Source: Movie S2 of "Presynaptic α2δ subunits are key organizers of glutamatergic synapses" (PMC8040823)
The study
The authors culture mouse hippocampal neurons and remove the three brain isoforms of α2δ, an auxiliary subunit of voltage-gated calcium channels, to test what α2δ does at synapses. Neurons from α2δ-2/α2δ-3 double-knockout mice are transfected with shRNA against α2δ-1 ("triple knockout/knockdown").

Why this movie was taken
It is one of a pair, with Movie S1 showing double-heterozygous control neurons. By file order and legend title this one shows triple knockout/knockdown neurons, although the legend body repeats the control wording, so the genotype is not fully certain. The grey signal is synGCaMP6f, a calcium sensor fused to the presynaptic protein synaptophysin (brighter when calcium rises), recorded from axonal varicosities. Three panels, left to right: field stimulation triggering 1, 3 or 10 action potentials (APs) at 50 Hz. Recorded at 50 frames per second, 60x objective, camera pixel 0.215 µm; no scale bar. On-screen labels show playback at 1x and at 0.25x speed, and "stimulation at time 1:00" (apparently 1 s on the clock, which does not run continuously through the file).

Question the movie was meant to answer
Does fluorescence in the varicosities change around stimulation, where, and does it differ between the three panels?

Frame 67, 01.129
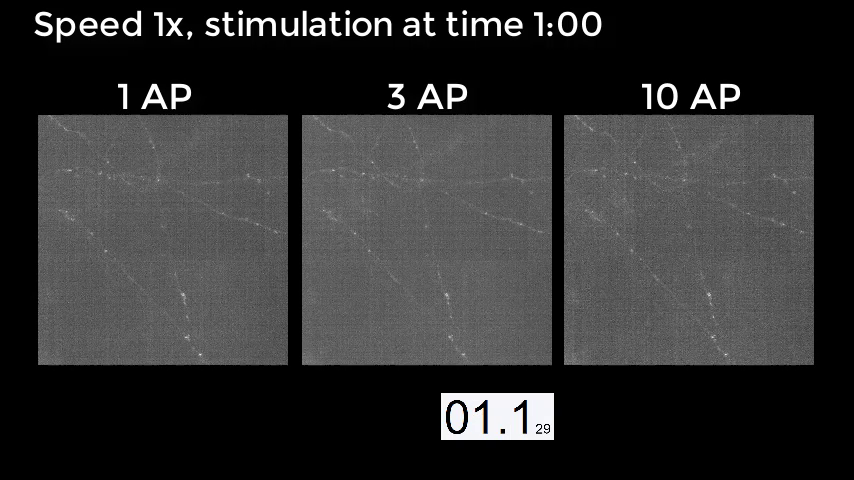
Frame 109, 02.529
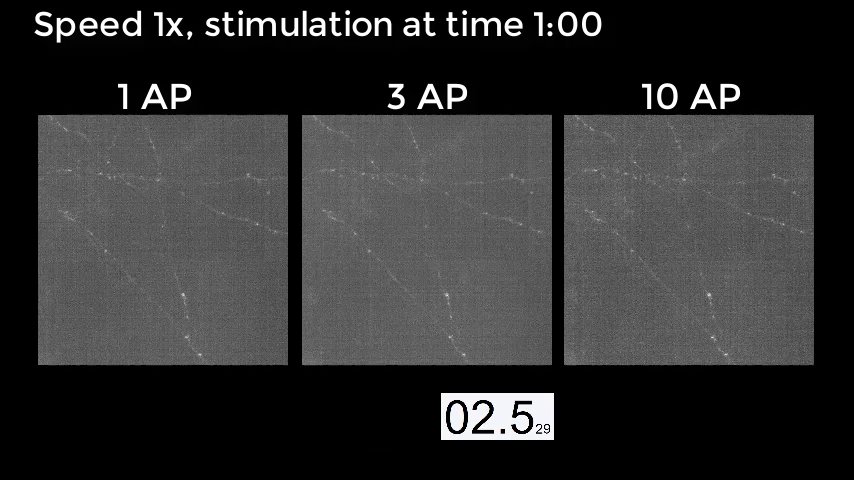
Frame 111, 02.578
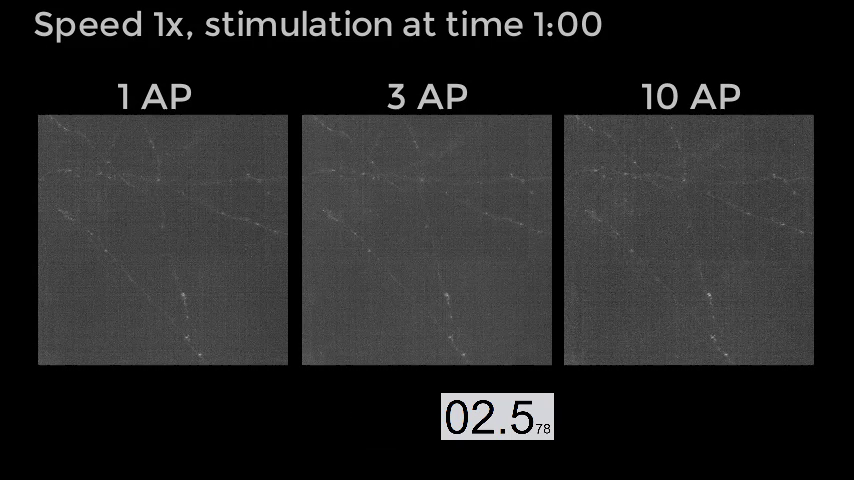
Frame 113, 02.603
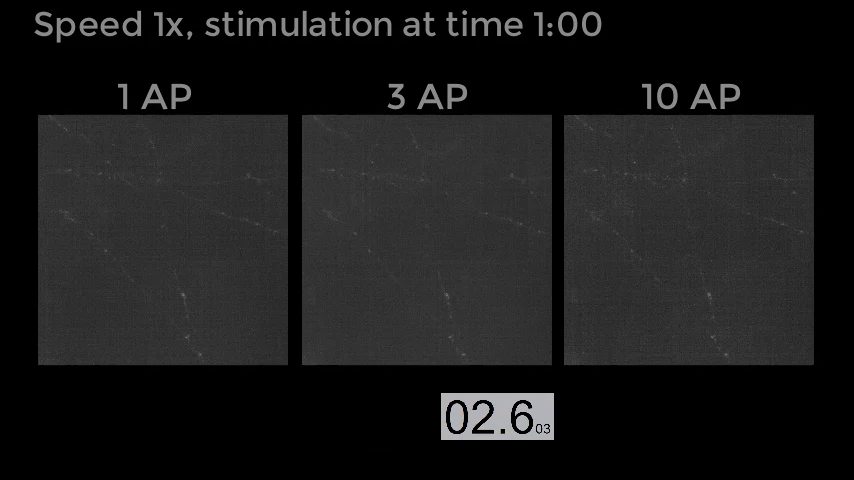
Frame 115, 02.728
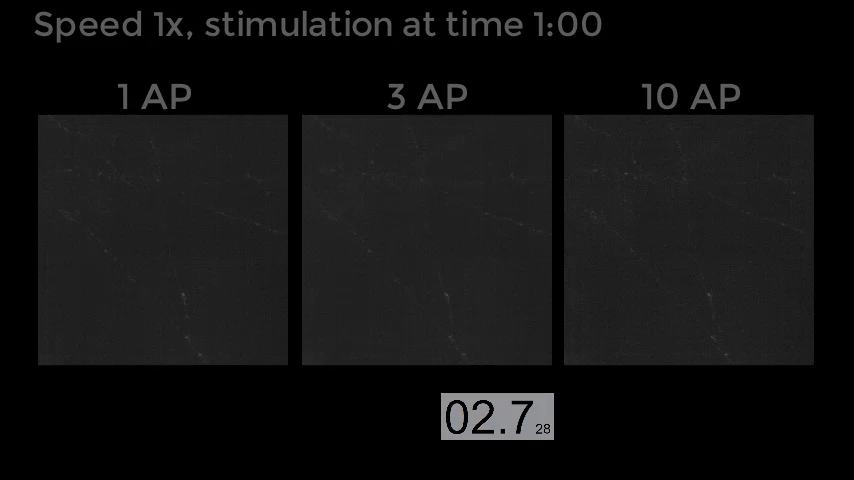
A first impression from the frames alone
One spike gives nothing, while three spikes give nearly the control response: a threshold, not a uniform scaling-down. Seen and measured in the notes: rises among the responding boutons were about 0, 26 and 97% after 1, 3 and 10 spikes, against about 19, 29 and 131% in the control movie. If loss of α2δ cut every spike's calcium entry by the same factor, enough to remove the single-spike signal, the three-spike signal should also fall clearly, yet 26 and 29% hardly differ. Inference: either entry per spike facilitates within a train (residual channels, buffer saturation), the cooperative sensor hides a small first entry, or the single stimulus failed to fire these axons in this trial. The failure explanation is ordinary and not excluded. One field per genotype.

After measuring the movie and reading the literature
One-spike calcium signal missing, three-spike signal present
In the one filmed nerve-cell field lacking the calcium-channel helper α2δ, none of the 29 responsive terminals showed a detectable signal to one spike although 15 did to three spikes, but the paper already plots this unequal loss and a single trial cannot tell a threshold from a missed spike or a non-linear sensor.

The deciding tests (repeated single spikes, two-spike trials, axonal voltage, a linear indicator) cannot be run on this material: it holds one knockout/knockdown field, one control field and one trial per condition.

What is seen. Of 29 knockout/knockdown boutons that respond to ten spikes, 0 show a rise after one spike and 15 after three. In control the counts are 31 and 39 of 82. Responder means are -0.5, 26 and 92%, against 16.5, 28 and 120%, reproducing the first reader's numbers. Panels are aligned and backgrounds steady.

The claim that three spikes give nearly the control response is weaker. The ratio is 0.94 (0.60-1.36) in responders but 0.67 (0.39-1.06) over all boutons, and it reverses in the brightest boutons. Responders are 31% of knockout/knockdown boutons and 77% of control. The control field is itself odd: three spikes give 1.7 times the one-spike signal, against nearly tenfold in Fig. 2.

The paper already has the sound part. Peaks fall to 15, 34 and 48% of control at one, three and ten spikes, and silent boutons are 73, 44 and 39%. A later paper from the same model shows the same order. The printed one-spike mean is small, not zero, and predicts 1.2-1.8% here, near the detection limit. A flat trace is therefore no proof of a threshold.

Cause is untested. I favour, at about even odds, reduced entry per spike read by a supralinear, flattening sensor (GCaMP6f in boutons), plus silent boutons. A toy fit reproduces the printed means, but with five parameters for six values. Three results go against me. Control boutons matched for three- and ten-spike responses still give 17% at one spike, so one scaling factor does not link these two fields. Lowering external calcium scaled one- and three-spike signals equally in another study. The fit without silent boutons fails at ten spikes. On the other side, 29% of control responders also show nothing at one spike yet respond to three and ten, so the pattern is not unique to the knockout.

A missed spike in the single one-spike trial is the main rival, raised to about 30% by the matching test. Facilitation within the train remains possible (about 15%).

Verdict: the one-spike loss is real in this field (0 of 29 responders); unequal loss with spike number is in the source paper; a threshold is not established.

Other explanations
(a) The single stimulus failed to fire these axons (about 30%).
FOR: all-or-none look, 0 of 29 responders react, median 0.0%; the bouton-matching test favours a missing spike over a scaled one; one trial, and the axons may belong to one cell.
AGAINST: the same field responds to 3 and 10 pulses; the group 1 AP mean of 50 cells is also very low, which would require frequent failure across cells. Not tested: no voltage record.

(b) True facilitation of calcium entry within the train (about 15%).
FOR: the 1 AP deficit is largest in print; the matching test; buffer saturation and Cav2.1 facilitation are discussed in the method paper.
AGAINST: sensor non-linearity and spike failure give the same pattern; no 2 AP trial.

(c) Display, compression, focus or genotype mislabelling (about 5%).
AGAINST: two playbacks agree, panels are aligned, the method finds the control 1 AP rise. The legend title and last sentence say triple knockout, though its body says control. The same legend checks AP signals 'hardly detectable'; I find them in 15 of 93 boutons.

A related doubt: the control 3 AP panel may itself be under-responding (3 AP/10 AP about 0.24 against about 0.6 in print), which would create the near-match.

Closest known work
PMC8040823 (source; passages and Figs. 1-2 opened) is the nearest. Same: deficit largest at 1 AP and shrinking with spike number. Differs: 3 AP clearly reduced in the group, no threshold claim. Left as new: only that in this one field 0 of 29 responders show a 1 AP rise while their 3 AP mean equals that of the control field.

PMC9456004 (passages opened): same TKO/KD model and assay; non-responders 56/37/34% against 26/12/5%. Same order; no threshold analysis in the passages read.

PMC6477507 (passages opened): synGCaMP6f method paper; 0.258, 1.22, 3.51 dF/F for 1, 3, 10 AP; single-AP responses averaged over four trials; low calcium scales 1 and 3 AP about equally. No α2δ loss in the passages read.

PMC12045362 (passages opened): GCaMP6f in boutons strongly supralinear with spike number. No α2δ in the passages read.

PMC11171642, PMC7152798: seen in search results only, not opened.

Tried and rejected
Rejected: display or compression artefact (two playbacks, alignment, background). Rejected: method blind to 1 AP (32 of 106 control boutons detected). Tried, inconclusive: regression of 1 AP on 10 AP response across boutons, slope -0.002, CI -0.017 to 0.167. Tried, poor: single factor plus Hill curve without silent boutons; overshoots at 10 AP for decay of 60 ms and above. Tried, against my preferred reading: control boutons matched on 3 and 10 AP response keep a 17.3% 1 AP rise (24 unique matches). Tried: 22 brightest boutons, TKO/KD 1.2/21.8/77.9%, control 10.6/14.0/93.7%; the 3 AP order reverses with selection. Not possible: trial-to-trial failures, voltage, a second TKO/KD field.

